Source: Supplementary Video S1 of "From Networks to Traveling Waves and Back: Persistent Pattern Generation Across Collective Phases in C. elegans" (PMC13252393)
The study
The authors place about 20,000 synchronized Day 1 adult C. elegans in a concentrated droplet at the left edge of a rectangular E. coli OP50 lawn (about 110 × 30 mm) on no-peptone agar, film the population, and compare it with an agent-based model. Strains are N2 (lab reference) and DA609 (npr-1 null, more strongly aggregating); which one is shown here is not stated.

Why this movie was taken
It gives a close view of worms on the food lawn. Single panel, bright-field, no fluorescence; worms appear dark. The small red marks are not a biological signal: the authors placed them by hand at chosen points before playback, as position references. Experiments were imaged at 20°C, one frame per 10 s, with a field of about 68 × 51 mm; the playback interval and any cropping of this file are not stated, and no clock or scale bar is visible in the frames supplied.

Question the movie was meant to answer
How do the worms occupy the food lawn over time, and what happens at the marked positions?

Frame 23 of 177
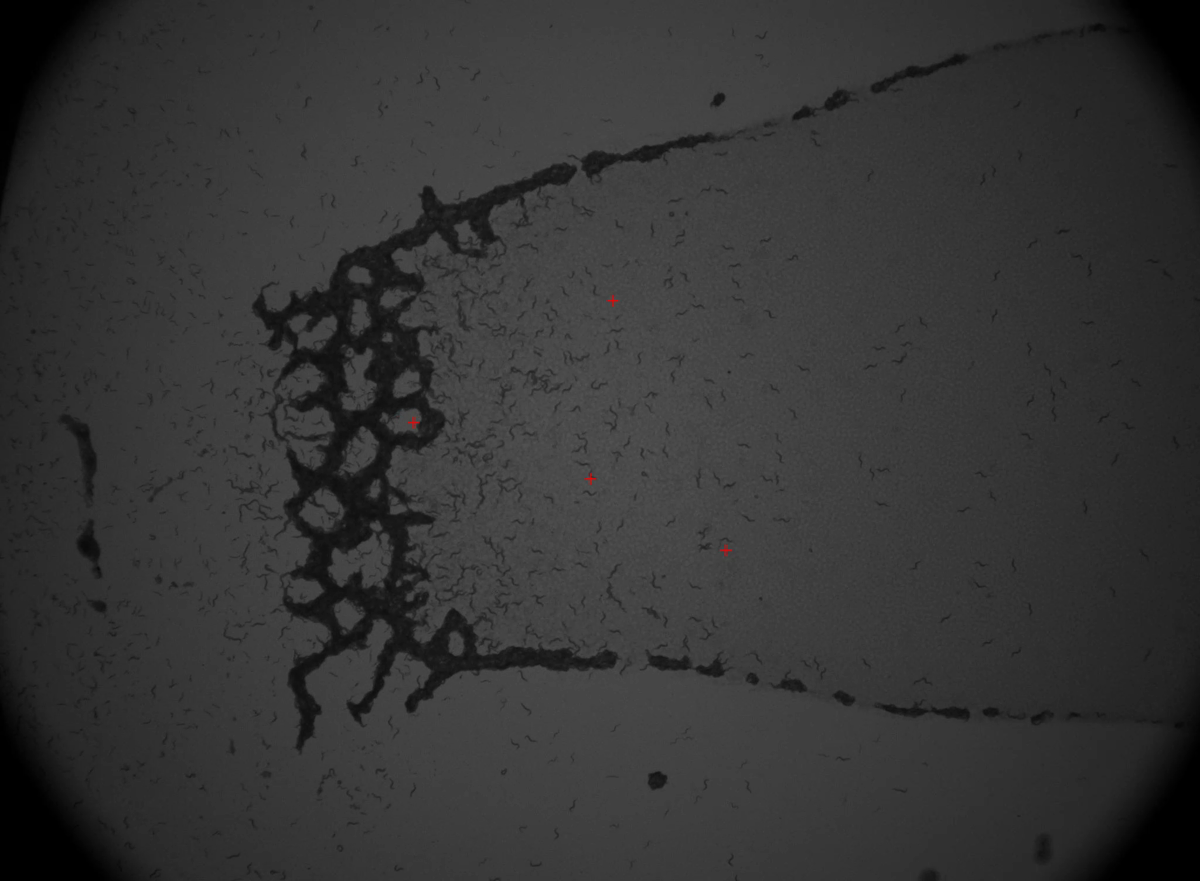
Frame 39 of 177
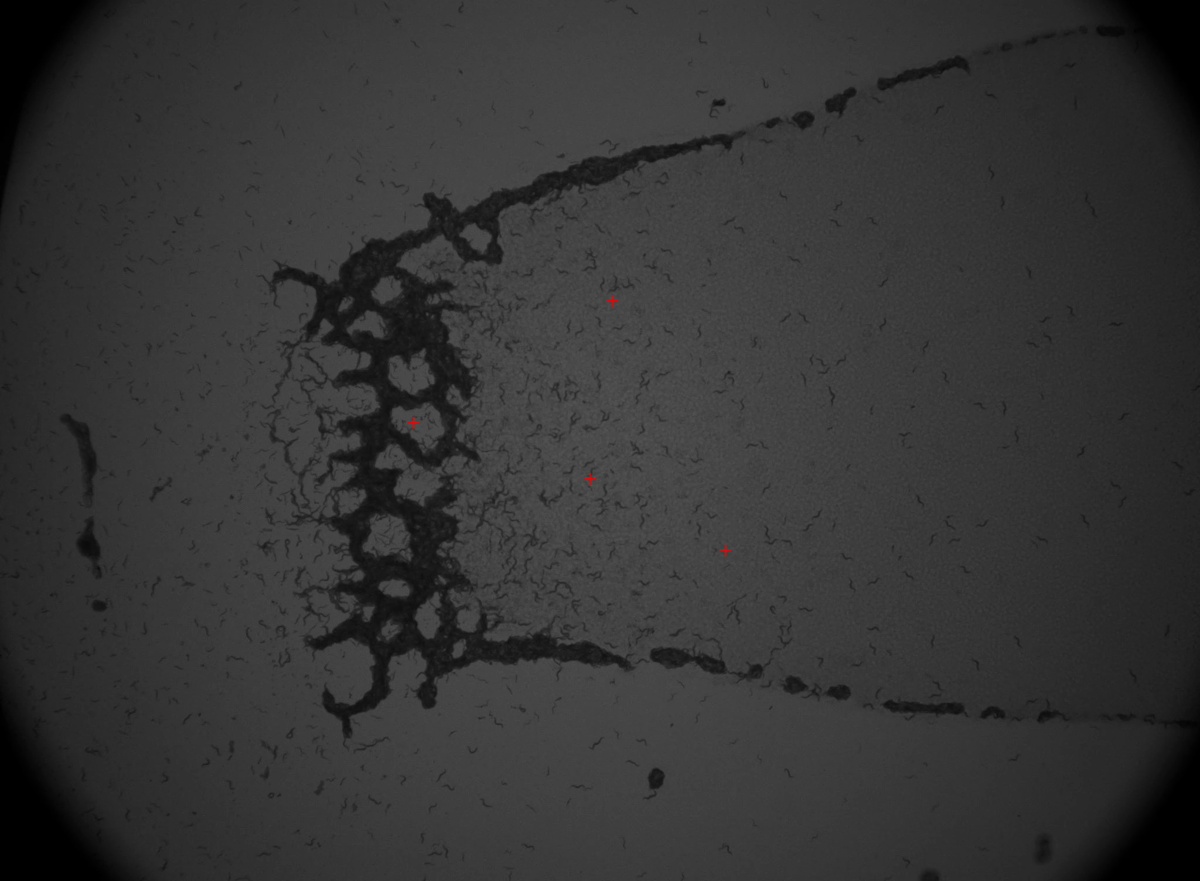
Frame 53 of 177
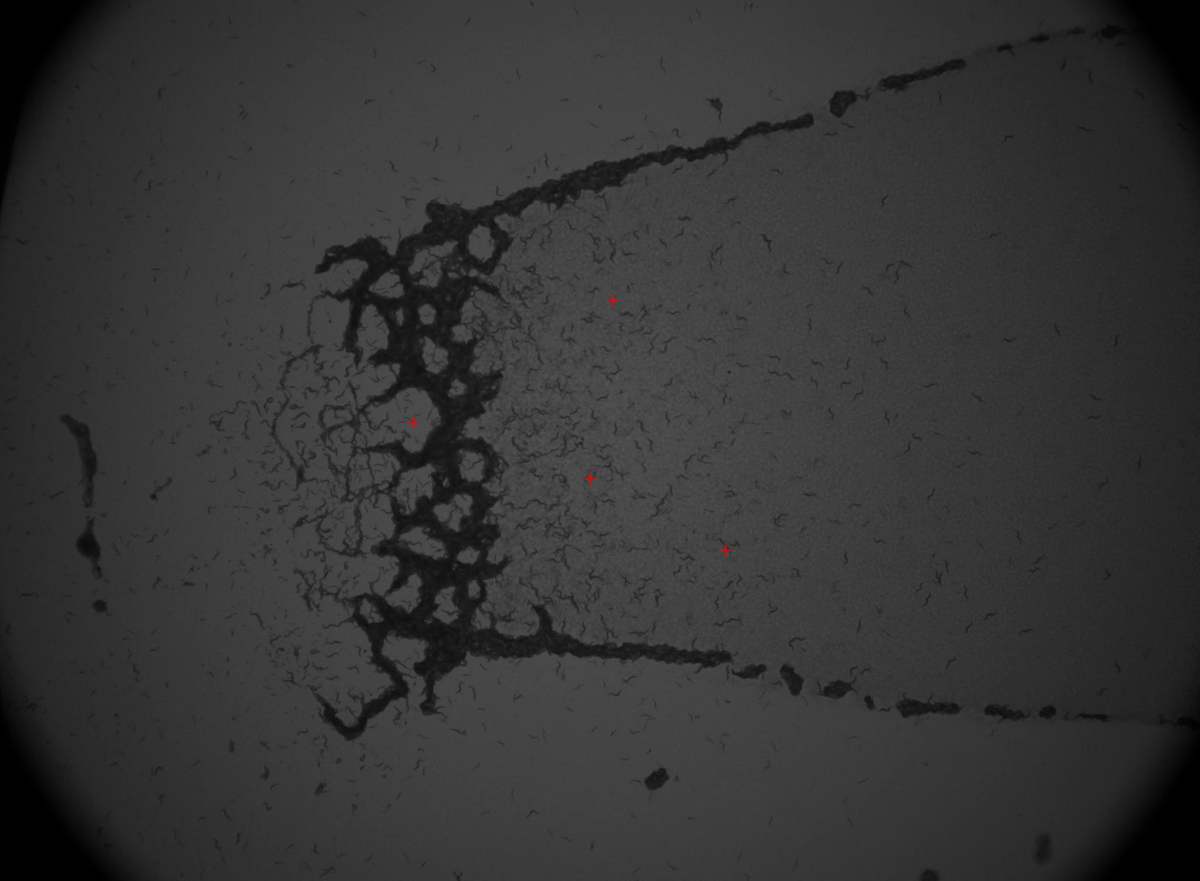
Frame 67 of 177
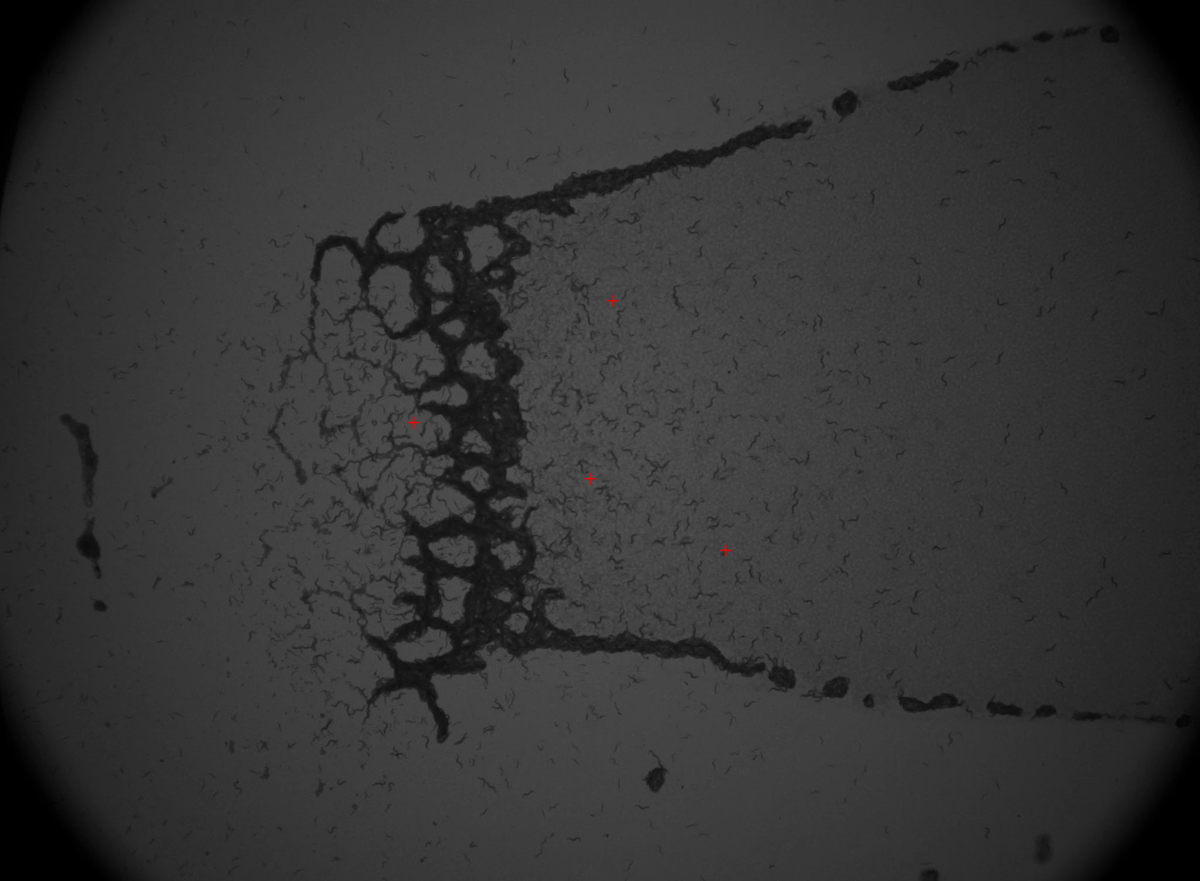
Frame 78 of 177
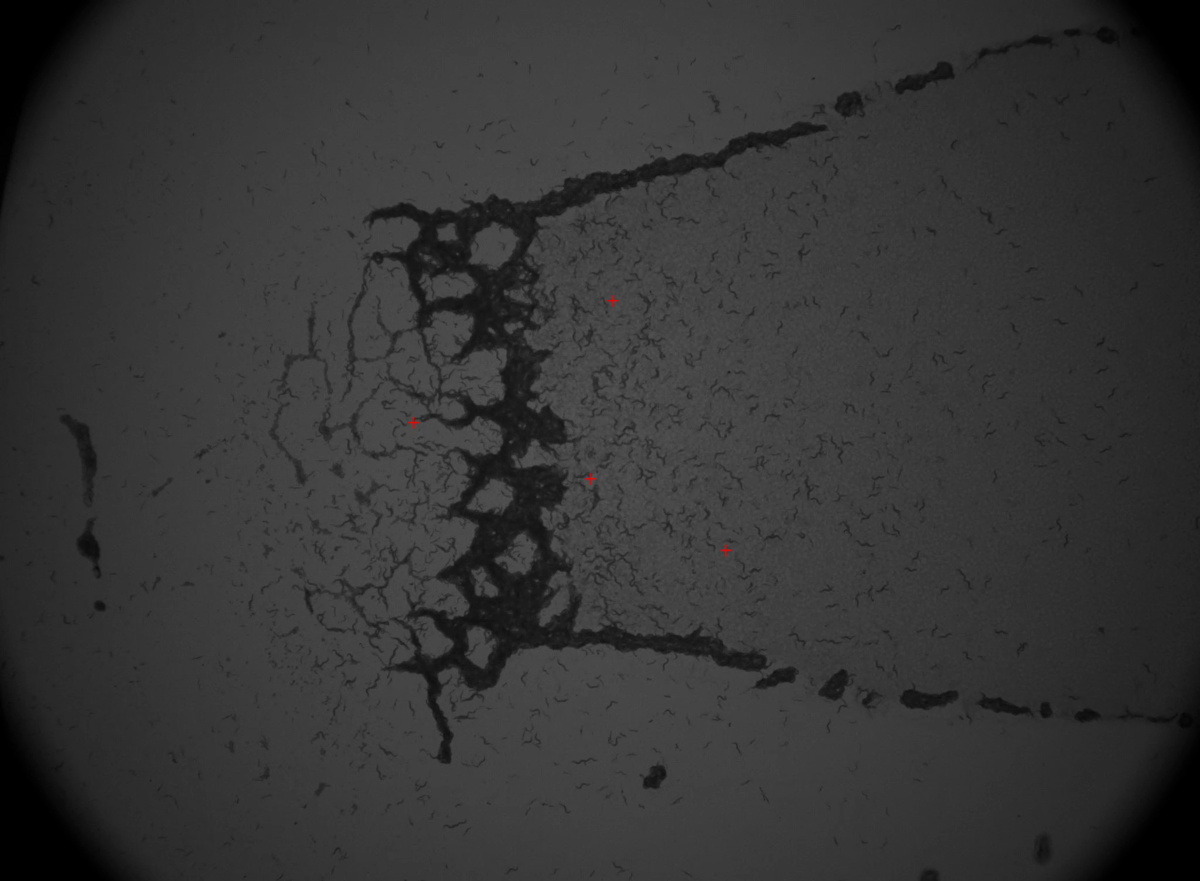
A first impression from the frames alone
Pores stay over the same ground while the network passes around them. Seen: each mark enters a bay, advancing fingers seal it, the site stays open inside the band, and the rear wall then opens behind it. The fixed marks show that the opening remains over the same ground throughout, and that ground loses its grain around enclosure. Inference: these pores are not carried along with the group. They may be inherited from patches grazed by scouts or front worms, or set by finger geometry or local oxygen. The authors chose the sites as gaps, so they cannot give the fraction of ground left uncovered.

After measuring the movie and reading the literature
Gaps in a worm swarm are eaten bare
As a dense band of worms crosses a bacterial lawn, its holes stay over fixed ground while the band builds at the front and dissolves behind, and in 20 of 21 measurable holes the ground the dense band had not covered still lost the lawn's darker look.

First, what limits the claim. The clearing result rests mainly on one recording of unstated strain; brightfield cannot prove food loss; and the tidy story of a bay sealed into a pore does not fit every pore. Of 44 complete unselected pores, 26 contain ground that the dense band had not covered by the time the pore opened, and 18 do not. At one of four marks grain rose rather than fell.

What holds firmly is that pores do not travel. All 44 moved at less than half the band's speed, with a median of -0.24 against about 2.5 px/frame; artificial carried pores were recovered correctly. The wall pattern also lags the band and decays within about 8-16 frames. The band treadmills, building in front and dissolving behind. Both real panels of Video S2 and both simulations repeat this. It is essentially the paper's own observation: Video S1's legend uses the marks to say gaps persist and 'remain unvisited', and Figs 1 and 3 plot the holes.

What I did not find in the paper is the state of the ground. All 35 measurable pores brightened by more than 0.03, while the same shapes placed ahead of the band did so in 0 of 35. Because most pore ground had some dense cover beforehand, I repeated this using only pixels never covered up to opening: 20 of 21 pores still brightened (median 0.086). Seventeen of 21 came within 0.02 of nearby wall ground or exceeded it; four fell short. In 15 of 19, at least half the change came before enclosure; three showed little or none early. Crops show the clear zone spreading from bay walls, and single worms enter pores. DA609 agrees on few pores. Thus 'unvisited' applies to the dense bundles only, and holes in an imprint need not be leftover lawn.

Does clearing decide where pores form? Future pore ground has lower grain at matched wall distance, but finger geometry and exposure account for it, and grain is normal 10-40 frames earlier. Inheritance from scout-grazed patches is not supported as a separate cause.

The cause is untested. Worms in the wall or strays may graze about a body length, or bacteria may be drawn into bundles, as Demir et al. saw bacteria concentrate in aggregates (PMC7202895). Wetting or smearing may contribute; glare and compression are unlikely. Oxygen was not tested. Imaging fluorescent bacteria inside pores would decide.

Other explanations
1. Pores inherited from already grazed patches. For: at matched wall distance (4-14 px) future pore ground has lower grain (0.029-0.030 v 0.036, p about 1e-5), and clearing often precedes closure (15 of 19). Against: grain is normal 10-40 frames before sealing; grain and brightness add nothing once geometry and exposure are included (AUC 0.715; with grain 0.709, with brightness 0.697; coefficients span zero). As an independent cause 0.15.
2. Pores carried with the group: 0 of 44. Rejected.
3. Ground cleared because a wall crossed it earlier. True for many pores (18 of 44 lack uncovered ground), but 20 of 21 uncovered remnants also cleared.
4. Bacteria drawn into bundles rather than eaten in the pore; Demir et al. saw bacteria concentrate in aggregates. Not separable; 0.4 as a contributor.
5. Optical change. Glare or compression unlikely: no distance trend behind the band, 0 of 35 ahead. Wetting or smearing not excluded; 0.2.
6. Local oxygen: untested.
7. Hand-picked marks: removed by using all pores.

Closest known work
Nearest: PMC13252393 (opened), same gaps, called unvisited; what is left as new is the clearing of ground inside them, and the pore speeds.
PMC7202895, Demir et al. 2020 (passages opened): thousands of worms, hole patterns, moving swarm, GFP bacteria concentrated in aggregates and declining front to back. Differs: no fate of hole ground or hole tracking in the passages read.
PMC6522220, Ding et al. 2019 (passages opened): clusters move by local food depletion; no holes in a band.
PMC6379388, Sugi et al. 2019 (passages opened): networks whose compartments coalesce and divide; no front or lawn clearing in passages read.

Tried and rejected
Carried pores: 0 of 44 (control). Low grain as independent predictor: apparent, gone with geometry.
Went against my reading: grain rose at mark (726,550); 18 of 44 pores lack uncovered ground and 40 of 44 cores had prior cover; clearing was more than 0.02 below wall ground in 4 of 21, though in 2 of 35 when covered pixels are allowed; 3 of 19 pores did not clear early. The rise of clearing with less cover in a check (0.071 to 0.097) is confounded with position and is absent in a check (0.090-0.094), so I claim no such trend. A first DA609 estimate gave less clearing in never-covered ground (+0.021 v +0.039); it included ground beside the wave, and restricting to pores gave +0.040. My first report did not test prior cover; a check does.
Technical: memory failure; a check stopped in its last print after the pore counts.

